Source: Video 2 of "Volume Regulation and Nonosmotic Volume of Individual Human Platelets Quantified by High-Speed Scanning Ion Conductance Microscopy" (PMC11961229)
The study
The authors use high-speed scanning ion conductance microscopy, in which an electrolyte-filled nanopipette scans the surface without touching it, to measure shape and volume of single living human platelets when the osmolarity of the medium is changed.

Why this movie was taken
It shows a harsher shock than the standard one (40% water). An adherent, spread platelet from a healthy donor, apparently without activator or drug (not stated for this movie), is imaged at room temperature; at 5:00 min isotonic buffer (295 mOsmol/L) is exchanged for buffer with 80% water. Single panel, top view. There is no fluorescent label: colour is surface height, from light blue (0, substrate) through black and brown to white (1.5 µm). Pixels are coarse because resolution was lowered for speed. Stated acquisition time 7 s per frame; the printed clock runs from 00:00 to 20:04 min. Scale bar 5 µm.

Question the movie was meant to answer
What happens, if anything, to the height, outline and surface shape of a platelet after a strong hypotonic shock, and when?

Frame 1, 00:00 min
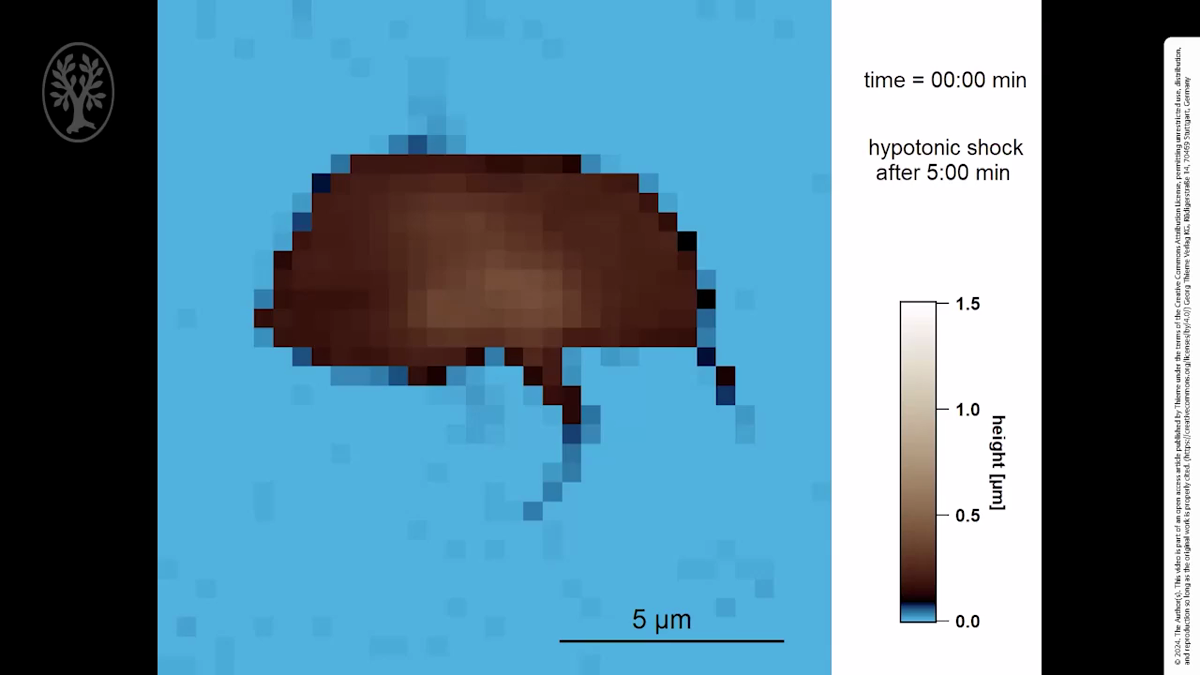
This is a living human platelet, an anucleate cell fragment that has already attached to the substrate and spread. On contact, platelets typically rebuild their actin, sending out filopodia and then filling between them with a thin lamella, while granules and other organelles gather in the centre. That organisation fits what we see: a sheet about 10 µm long and only about 0.2 µm high surrounds a central mound of roughly 0.4 µm, probably the organelle-rich zone. A curved, tapering filopodium several micrometres long leaves one long edge, a shorter one extends from a neighbouring corner, and a faint low trace on the opposite side may be another.

In isotonic buffer, water is near osmotic balance across the membrane, and volume is held by ion pumps and channels. At 5:00 the external osmolarity will fall to about a fifth, so water should rush in. The platelet can accommodate it by doming upward, drawing on membrane folds and the open canalicular system, and may then shed ions and water (regulatory volume decrease), or its membrane or cortex may fail. Adhesion should favour growth in height over area. For now the platelet is flat, low and smooth at this resolution, the baseline for comparison.

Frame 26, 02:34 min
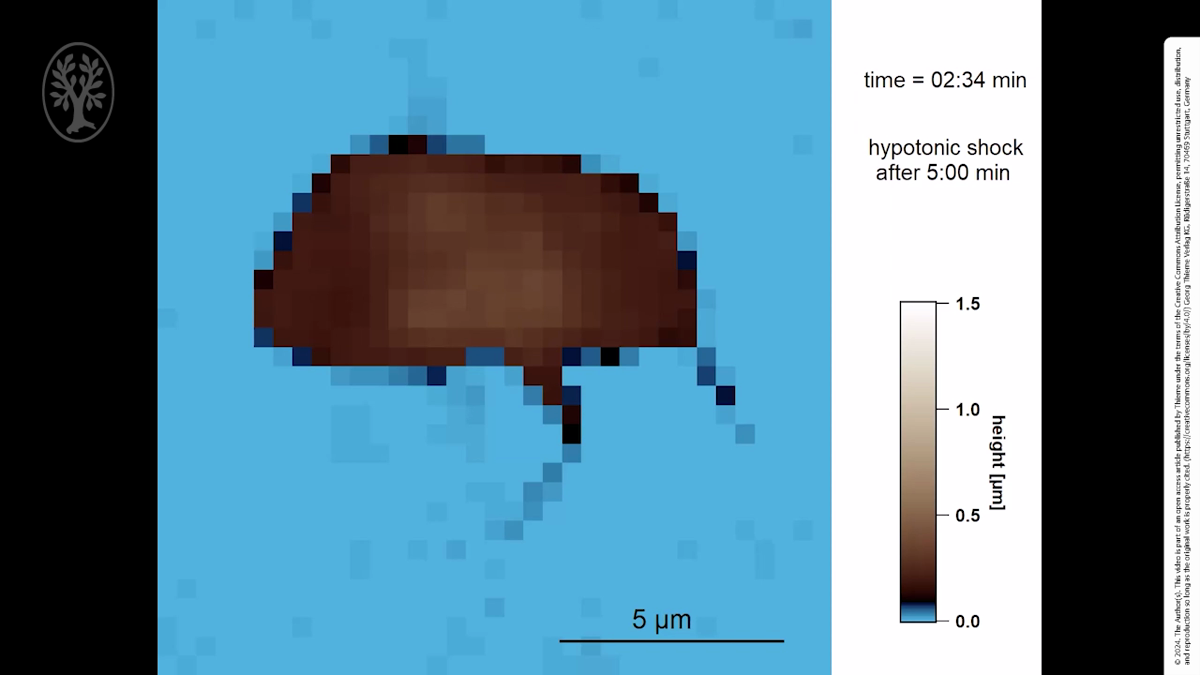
The platelet is still in isotonic buffer and close to a steady state, with no net swelling: its sheet stays about 0.2 µm high and its footprint is nearly the same. That argues for water and ion fluxes in near balance, and gives a stable baseline for the shock.

Within that stability, the central mound has become slightly lower and more even, its small peak of just over 0.4 µm fading gradually rather than flickering. Probably organelles and cytoplasm are settling or being redistributed as the cell finishes spreading, though the loss is small and volume cannot be judged by eye. The long filopodium keeps its root and curve, while its faint tip creeps outward and sideways by less than 1 µm. Slow actin growth or a loosely attached tip could explain this; one-pixel shifts elsewhere along the margin go in mixed directions and may include stage drift. Overall, the actin scaffold and adhesions are holding the spread shape.

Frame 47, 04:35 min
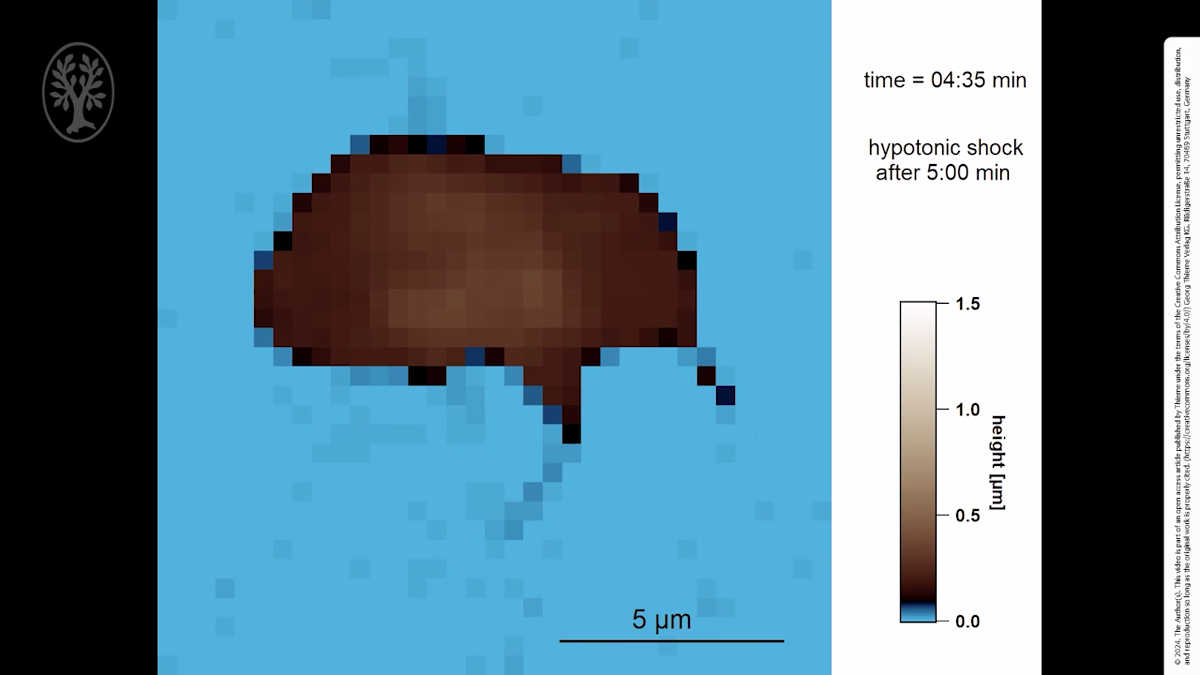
The platelet is still in isotonic buffer, 25 s before the shock, and is slowly remodelling its margin without swelling. The clearest change is at the root of the long filopodium: over about two minutes its narrow base widens step by step into a triangular web about as high as the surrounding sheet (0.2 µm), while the thin outer part keeps its curve. Lamella is probably filling the angle beside the filopodium, as branched actin does in spreading platelets; actin itself is not imaged, and membrane flattening onto the substrate could look similar.

Elsewhere, the margin advances slightly in places, and one shoulder of the opposite edge draws back by about one pixel (0.4 µm), so the footprint hardly changes. The shorter filopodium loses its faint end, by retraction or by thinning below detection. The central mound flattens a little further, to about 0.35 µm, consistent with late spreading. The baseline is therefore low and adherent but not completely static, so a fast rise after 5:00 would stand out from this slow drift.

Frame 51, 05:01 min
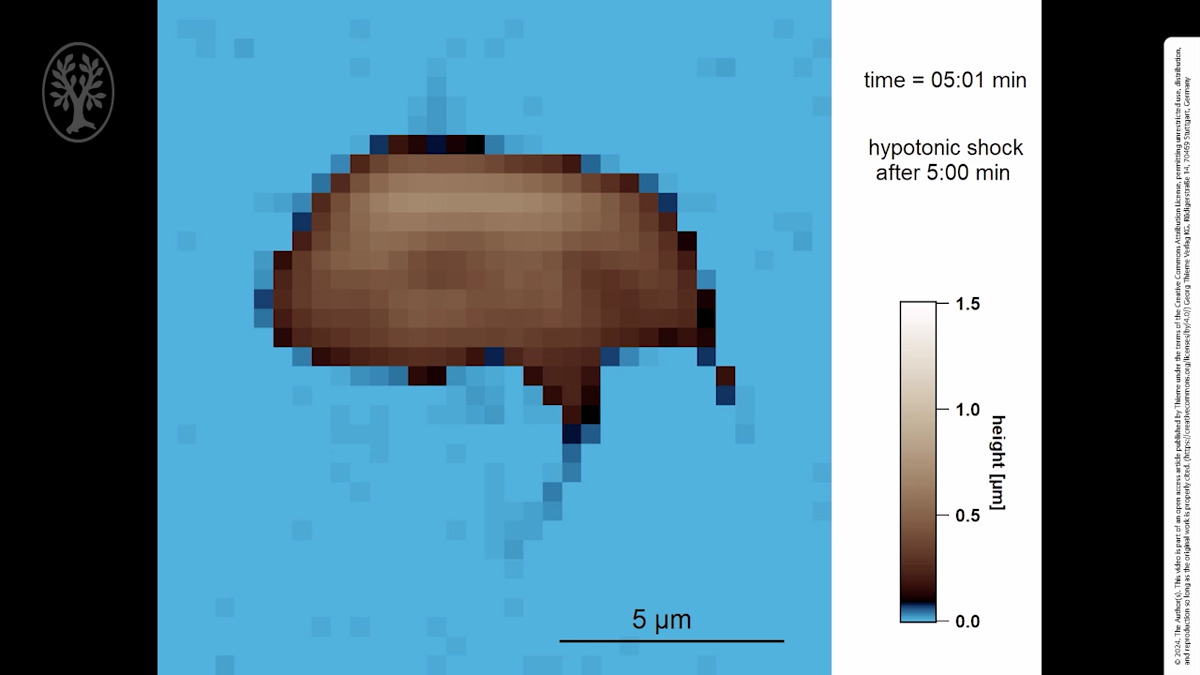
The platelet has begun to swell: water is entering down the new osmotic gradient faster than the cell can shed solute. Nearly the whole body is higher than at 04:35 while the outline hardly changes, and the volume under its surface has grown by about two-thirds, from roughly 9 to 16 µm³. That speed sets this apart from the slow baseline drift.

The rise looks uneven. The long side away from the filopodium, only about 0.2-0.3 µm high before, now forms a ridge near 0.7 µm, with a shallow dip of about 0.4 µm beside it, and the rise fades to almost nothing at the filopodial web. Most of this gradient probably reflects timing: each image is scanned row by row while the platelet swells, and a second platelet given the same shock shows its first rise graded in the same direction. Local yielding of the cortex may add to it, but this image alone cannot show that.

Adhesions appear to hold the margin and direct growth upward; the extra surface probably comes from membrane folds and the open canalicular system. The cell's sideways shift of about 0.4 µm looks like drift. There is no sign of rupture.

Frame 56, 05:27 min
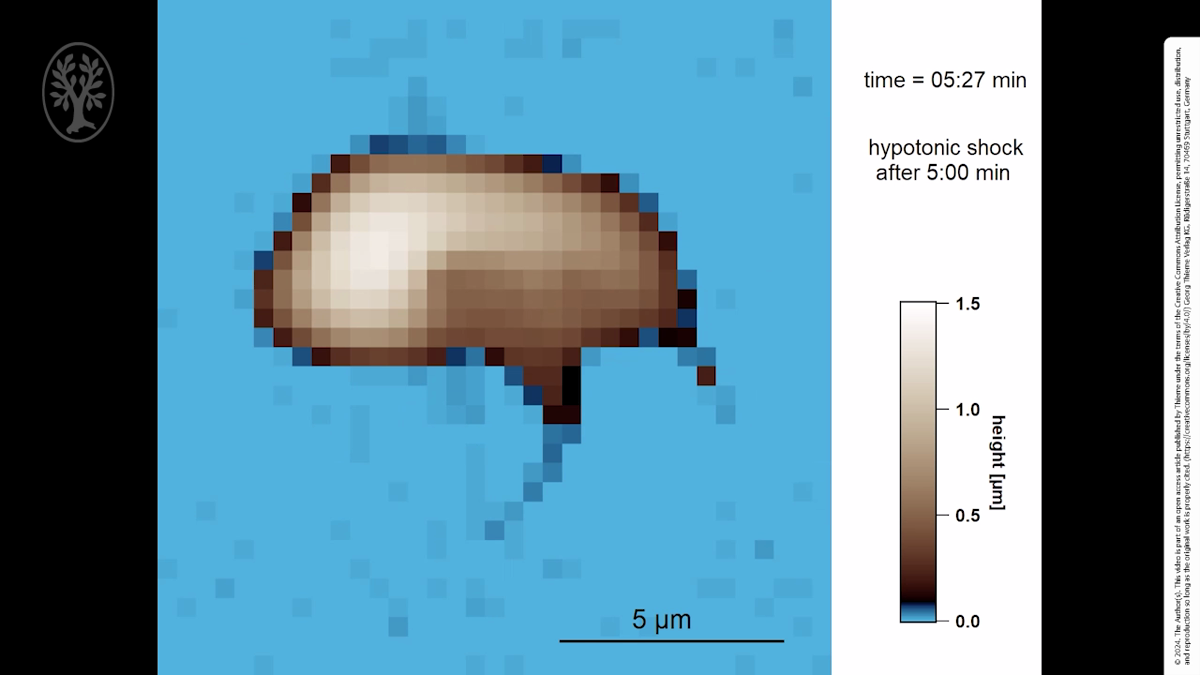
The platelet is still taking up water faster than it can lose solute, and within 26 s its swelling has become strongly lopsided. One end has domed from about 0.4-0.6 µm to nearly 1.4 µm, and the ridge along the long side away from the filopodium has risen to about 1.0 µm. The half bordering the filopodial web stays near 0.5 µm, separated from the dome by a steep step.

Since osmotic pressure should act throughout a continuous cytoplasm, the difference probably lies in restraint. Membrane may be yielding or peeling from a weak cortex at the dome, while cytoskeletal or organelle links hold the lower part down. Row timing alone cannot explain a contrast within the same rows, though the step's straight edges may partly reflect the scan.

Adhesions still hold the footprint: the margin and filopodium move together by about one pixel, as in drift. Neither collapse nor volume recovery is visible yet.

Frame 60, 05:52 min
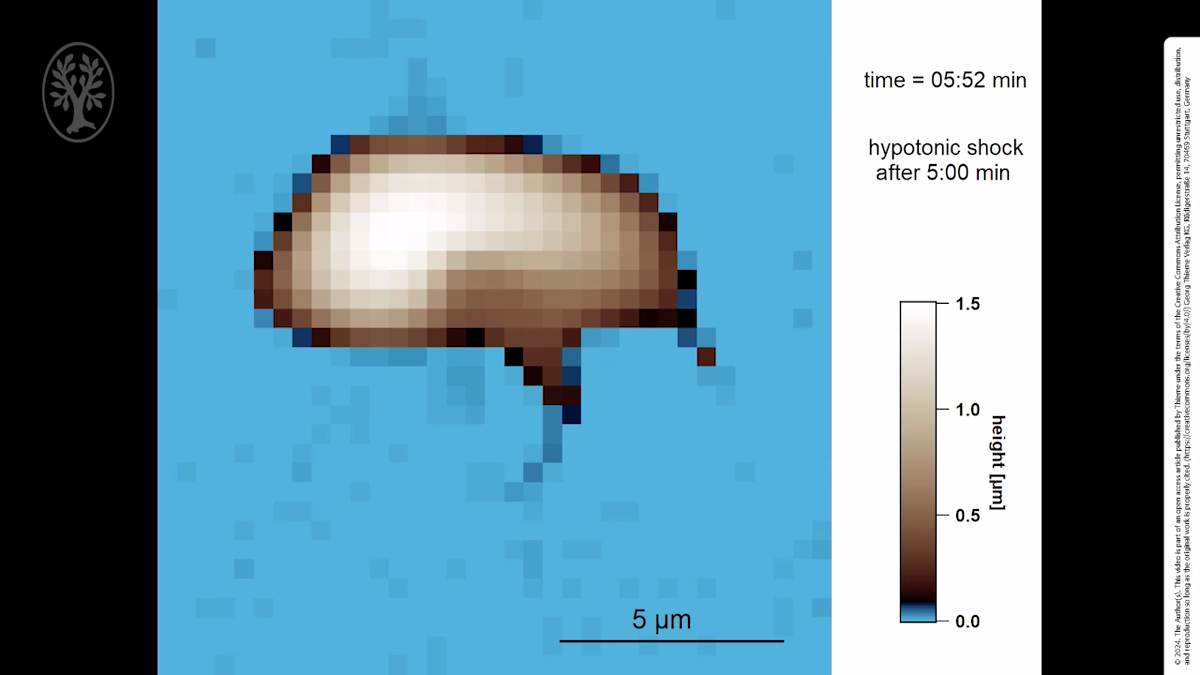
The platelet is still gaining water, so influx still exceeds any solute loss by regulatory volume decrease. The dome has reached about 1.5 µm, and the ridge leading from it toward the other end has risen from about 1.0 to 1.2-1.3 µm. The peak seems to rise more slowly than just after the shock, but 1.5 µm is the top of the scale, so the true summit could be higher.

Swelling is now spreading sideways within the cell. The dome and ridge advance about one pixel into the low half, whose far end rises to about 0.6-0.7 µm, leaving a smaller pocket near 0.5 µm beside the filopodial web. This supports local restraint that is gradually giving way, probably cortical links detaching or stretching under pressure, though the scan may still sharpen the step.

The margin and web shift together by about one pixel, again like drift, so adhesions hold the footprint and the surface remains unruptured at this resolution.

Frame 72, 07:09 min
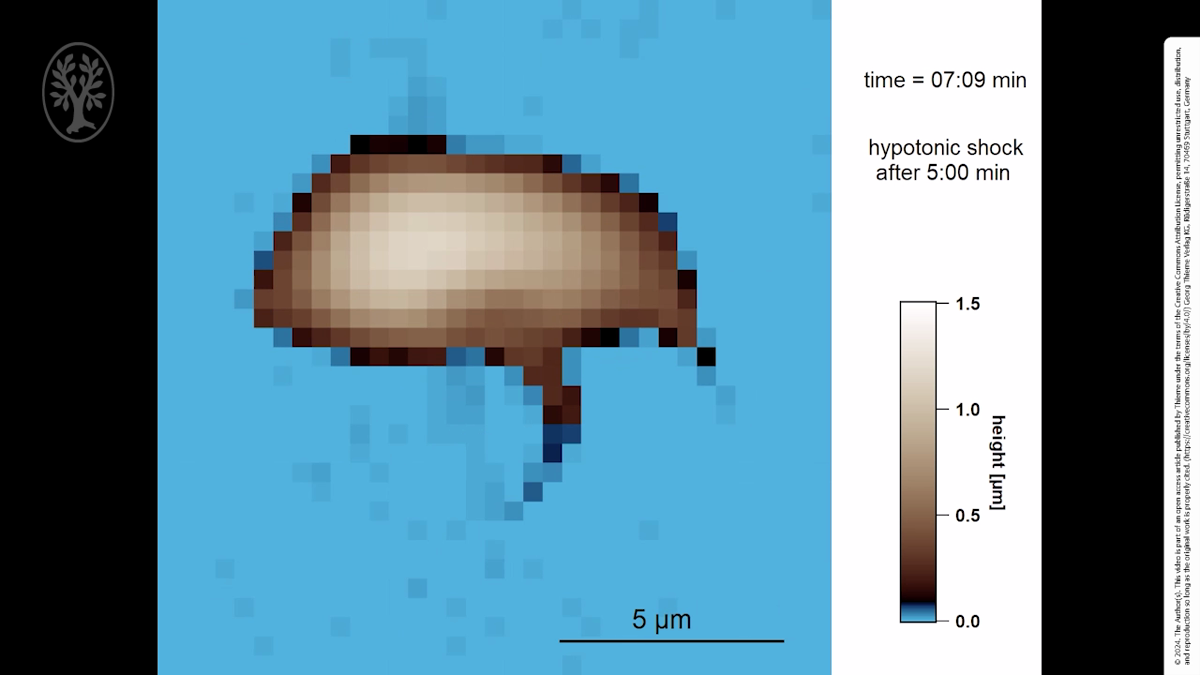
The platelet has passed its peak swelling and is now losing volume, so water is leaving faster than it enters. The dome stays near 1.5 µm and the neighbouring ridge still gains a little until about 06:18; then both sink smoothly, the summit to about 1.35 µm by 06:44 and 1.2 µm now. The volume under the surface falls over the same 51 s by about a fifth, from at least 29 to 23 µm³. The footprint barely widens and the low pocket beside the filopodial web stays near 0.5 µm, so the fall is not explained by fluid merely moving sideways.

The likely cause is regulatory volume decrease: in other swollen cells, K⁺ and Cl⁻ channels open and salt leaves with water following. A slow leak through damaged membrane could look similar, but the gradual, dome-shaped decline argues against a burst.

The step between dome and pocket softens mainly because the dome sinks, perhaps as membrane tension eases. The web and filopodium persist, with a slightly higher outer base, so adhesions still hold. The body remains far above its baseline of about 0.2-0.4 µm: only about a third of the gained volume has been shed.

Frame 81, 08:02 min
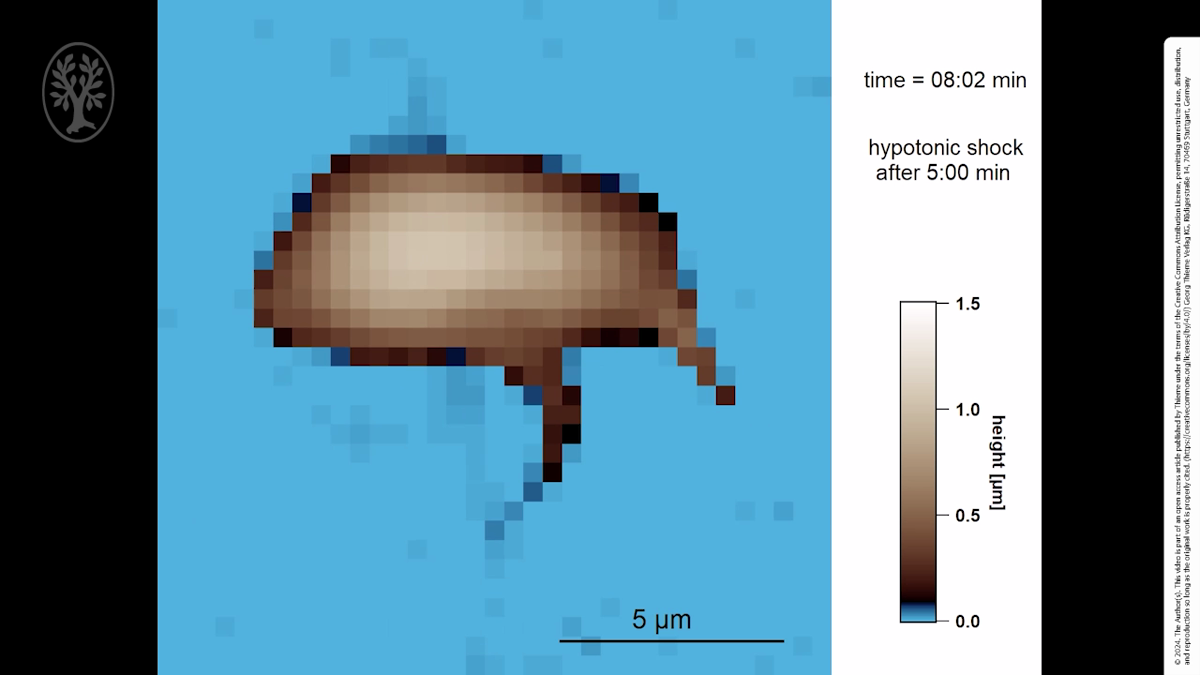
The platelet is still shedding water, but more slowly: the summit falls from about 1.2 to 1.1 µm in 53 s, against roughly 0.15 µm in the 25 s before. As solute leaves, the osmotic drive and membrane tension probably ease together, as expected in regulatory volume decrease.

The low pocket beside the web now fills to about 0.6-0.7 µm and the step becomes a smooth slope. The remaining restraint has therefore probably given way, letting cytoplasm spread sideways, so some of the dome's fall over this interval is redistribution rather than loss.

Both filopodia thicken outward at the same time. The corner one goes from a faint trace to a stalk about 0.4 µm high at its base, and the raised part of the long one advances by about 1 µm. Cytoplasm may be inflating existing membrane tubes, since low traces already lay ahead; renewed actin growth could look similar. On the opposite edge a thin ledge sinks below 0.1 µm, but the footprint otherwise holds, without sign of rupture.

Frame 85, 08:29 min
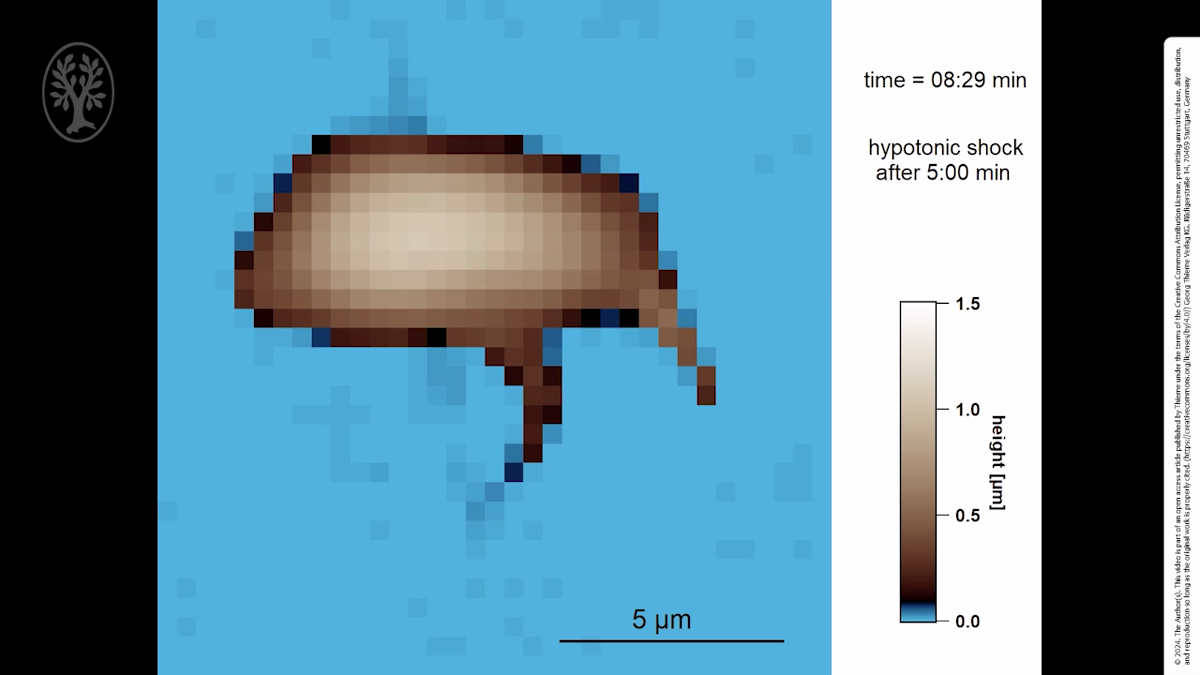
The platelet has stopped losing volume and is mainly evening out its shape. The summit stays near 1.1 µm over these 27 s and the volume under the surface holds at about 21.5 µm³, so net water loss has ceased for now with the cell still more than twice its isotonic volume. After allowing for a drift of the whole cell by about 0.4 µm, the flank facing the web rises by up to 0.1 µm while the opposite flank sinks by about half as much, leaving a smoother, more centred dome. This supports the earlier idea that local restraint has given way, so the cytoplasm and cortex can settle toward a more uniform tension.

The body remains well above its baseline. In such dilute medium, full recovery would require shedding most osmotically active solute, and impermeant proteins and organic molecules probably limit how far that can go.

Both filopodia remain raised, with no clear growth. The margin holds, with no sign of rupture.

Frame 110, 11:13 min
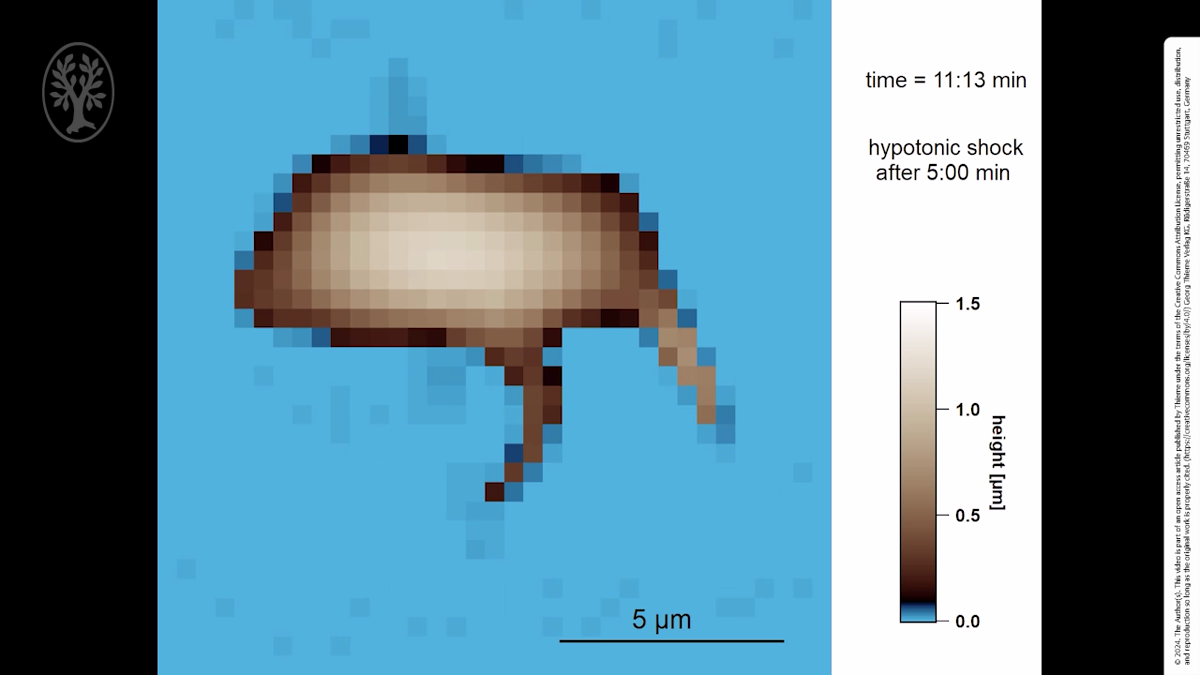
Recovery has stalled: the platelet keeps its swollen volume and domes a little higher, its summit rising gradually from about 1.1 to 1.2 µm. The total volume under the surface rises only about 4%, to roughly 22.5 µm³, and the gain lies in the filopodia, while the body itself stays constant. Regulatory volume decrease has therefore stopped or is nearly balanced by water entry, and the higher dome comes mainly from cytoplasm shifting within the body.

That shift has a direction. The margin and flank opposite the web sink by about 0.2-0.3 µm and the margin there draws in by about 0.4 µm, while the web-side flank rises by a similar amount. The faint traces on the substrate stay in place, so this is movement of the cell and not drift; local contraction of the cortex or loss of edge adhesion could drive it.

Both filopodia keep filling. The corner one rises along its outer part from about 0.3-0.4 to 0.6-0.7 µm, higher than its own neck, and its raised length grows by about 0.4 µm. Fluid may be inflating it, or it may be lifting off the substrate, since the probe records only its upper surface. The long one rises to about 0.3 µm and its raised part extends similarly. The surface shows no rupture.

